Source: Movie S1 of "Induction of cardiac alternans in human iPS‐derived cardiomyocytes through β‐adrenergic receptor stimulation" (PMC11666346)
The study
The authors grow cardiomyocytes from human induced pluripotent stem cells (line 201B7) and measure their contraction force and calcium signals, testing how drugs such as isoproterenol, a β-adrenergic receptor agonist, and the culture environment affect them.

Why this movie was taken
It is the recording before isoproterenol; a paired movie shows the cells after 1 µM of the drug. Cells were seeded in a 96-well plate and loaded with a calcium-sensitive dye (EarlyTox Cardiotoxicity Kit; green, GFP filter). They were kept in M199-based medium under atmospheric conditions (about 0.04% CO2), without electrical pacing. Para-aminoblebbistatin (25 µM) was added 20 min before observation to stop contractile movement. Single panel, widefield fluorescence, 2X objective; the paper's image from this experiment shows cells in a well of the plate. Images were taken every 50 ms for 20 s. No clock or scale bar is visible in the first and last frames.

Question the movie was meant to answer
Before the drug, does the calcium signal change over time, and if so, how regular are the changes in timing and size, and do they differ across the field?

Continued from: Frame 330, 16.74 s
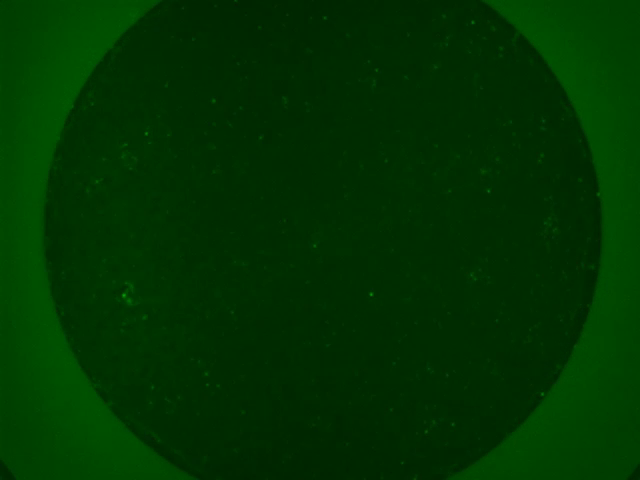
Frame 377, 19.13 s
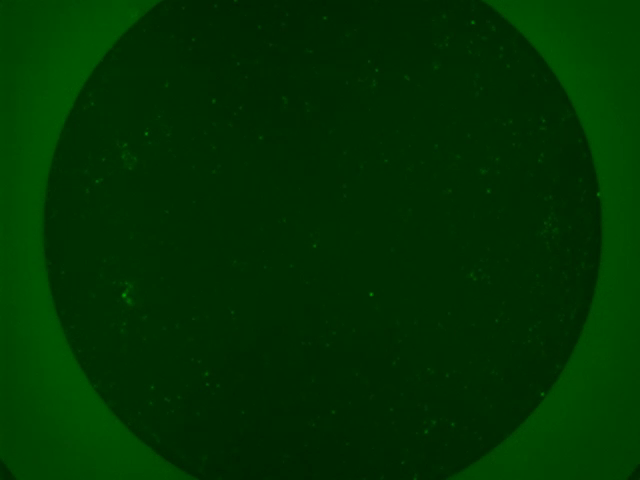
The cardiomyocytes finish the fifth recovery and enter another long diastole. The dye signal left in the left-hand cells at 16.74 s falls to a trace by about 17.1 s, and the marginal strand again blends into the dark gap. The sheet then stays at its floor through 19.13 s, with no visible extra beat or after-release. SERCA and the sodium-calcium exchanger probably hold calcium low while pacemaker-like cells drift toward threshold, which the dye cannot show.

The short streak below the bright cluster is still clearly raised at 17.15 s, after its neighbours have dimmed, and is only faint by 17.56 s. This repeats its lag after the fourth beat, so slow calcium handling is probably a stable property of those few cells, perhaps because they are stressed or poorly coupled beside damaged neighbours.

The earlier spacing puts the next sheet-wide rise at roughly 19.0 to 19.2 s, so it is due now. The lower-left cells show no lead at 19.13 s; the quiet sheet still fits the rhythm, but only if the beat follows almost immediately.

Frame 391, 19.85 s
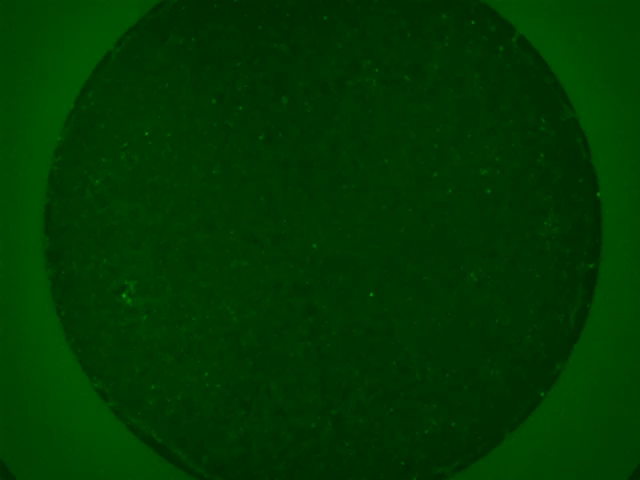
The cardiomyocytes fire a sixth sheet-wide calcium transient on schedule, again from the lower left. At 19.19 s lower-left cells have made about half their rise while the upper right has made little more than a tenth; the whole well is high by 19.24 s, peaks near 19.35 s, then falls through 19.85 s, while the plate holds nearly steady. All six beats have now risen first on the left or lower left, so a pacemaker region in or just beyond that part of the well is likely, though its exact site is not resolved.

Five intervals run from about 3.2 to 3.4 s and average 3.3 s, or 18 beats per minute, a spread of about 3%. Peaks agree to within about 1%, suggesting a stable calcium load.

By 19.85 s right-hand cells keep about 40% of their rise and the left almost 90%, so the earliest cells again recover last; longer action potentials or slower clearance could hold them up. Strands along the right margin also brighten with the sheet without shifting, so the edge cells are excitable while myosin is blocked. This slow, regular rhythm is the baseline for isoproterenol, which normally quickens beating and calcium clearance.

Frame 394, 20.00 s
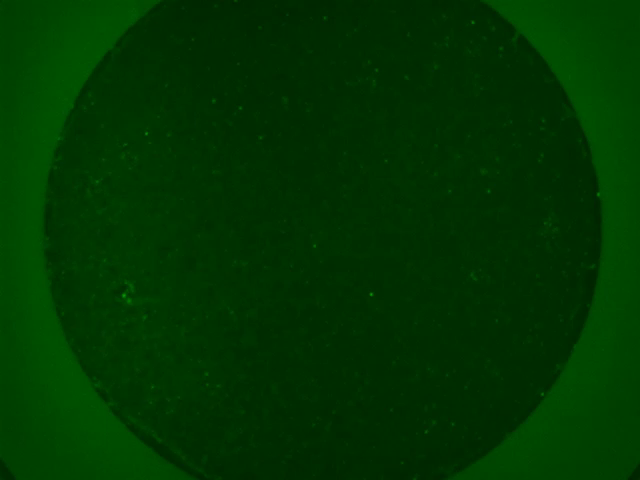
The cardiomyocytes keep clearing the sixth beat's calcium, and recovery again sweeps from right to left. Right-hand cells fall from about 40% of their rise at 19.85 s to about 16%, and central cells from about half to a fifth. Left-hand cells and the lower-left marginal strand still glow at 20.00 s, the left keeping about 70% of its rise. The plate holds steady. The decline is graded across successive 50 ms frames, supporting a gradient in recovery time rather than two separate cell groups.

About 0.8 s after onset, this closely matches the third beat at 10.23 s, so the same sequence recurs with little visible change over the recording. The strands along the right margin fade with their neighbours, which supports live cells there, while the bright cluster persists.

The recording stops before the left-hand cells fully relax. Before the drug, then, calcium rises from the left or lower left and crosses the sheet within tens of milliseconds about every 3.3 s, with nearly identical peaks but uneven recovery. Activation order cannot set that gradient, since the first cells to fire recover last; whether action potential duration or clearance does remains open.

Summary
The coupled sheet of human iPSC-derived cardiomyocytes generates its own slow calcium rhythm. The movie opens in the decay of an earlier beat, still clearly raised on the left. Six sheet-wide transients follow, passing half-height at about 2.73, 6.04, 9.44, 12.65, 15.84 and 19.21 s. Each rises first on the left (first beat) or lower left (the others) and crosses the well within roughly 20–30 ms. Dye signal peaks within about 0.15–0.2 s, then falls, lasting about 0.9 s on the right and 1.3 s on the left. In cardiomyocytes generally, this reflects L-type calcium entry triggering ryanodine-receptor release, then clearance by SERCA and the sodium-calcium exchanger; gap junctions probably synchronise the cells. None of these was measured here. Recovery runs opposite to activation, from right to left, on every beat, so the first cells to fire are the last to relax (10.23 and 20.00 s). Long diastoles separate beats, with no visible extra beat or after-release. The surrounding plate stays nearly steady and the cells hold position with myosin blocked, so the changes report calcium rather than lamp flicker or movement.

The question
Yes: calcium rises and falls repeatedly before the drug. Five intervals of about 3.31, 3.40, 3.21, 3.19 and 3.37 s average 3.30 s, or 18 beats per minute, with a spread near 3%. That variation exceeds the 50 ms sampling, though a few repeated frames leave each interval uncertain by about one or two frames. Sheet-wide peaks agree to within about 1%, so size is nearly constant. The field differs in space: the displayed rise is largest at the centre and smallest on the left, although uneven lighting or dye loading could cause that. Timing differs more securely, with a left-sided lead of tens of milliseconds and a left-sided recovery 0.25–0.3 s late. This movie alone says nothing about isoproterenol's effect.

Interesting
1. Left-hand cells hold a plateau about twice as long as right-hand cells, then fall about as steeply. Longer action potentials fit best; slower calcium clearance or a dye near saturation remain possible, while late activation is excluded because these cells fire first. I am confident of the gradient but not its cause. Simultaneous voltage and calcium imaging, with a lower-affinity dye, would separate these.

2. A pacemaker region probably lies in or just beyond the lower-left part of the well, with its entry point differing slightly on the first beat. I am confident of the leading side and unsure of the exact site or conduction speed, roughly 20–30 cm/s at this coarse sampling. Faster activation mapping, with focal pacing or local ablation, would test it.

3. The rhythm of about 18 beats per minute is slow compared with many iPSC-derived cardiomyocyte cultures. Low CO2 shifting the medium's pH, cooling, dye buffering or the myosin blocker could slow it, or the cells may simply pace slowly. I am sure of the rate, unsure of the cause. Varying each condition separately would show which matters.

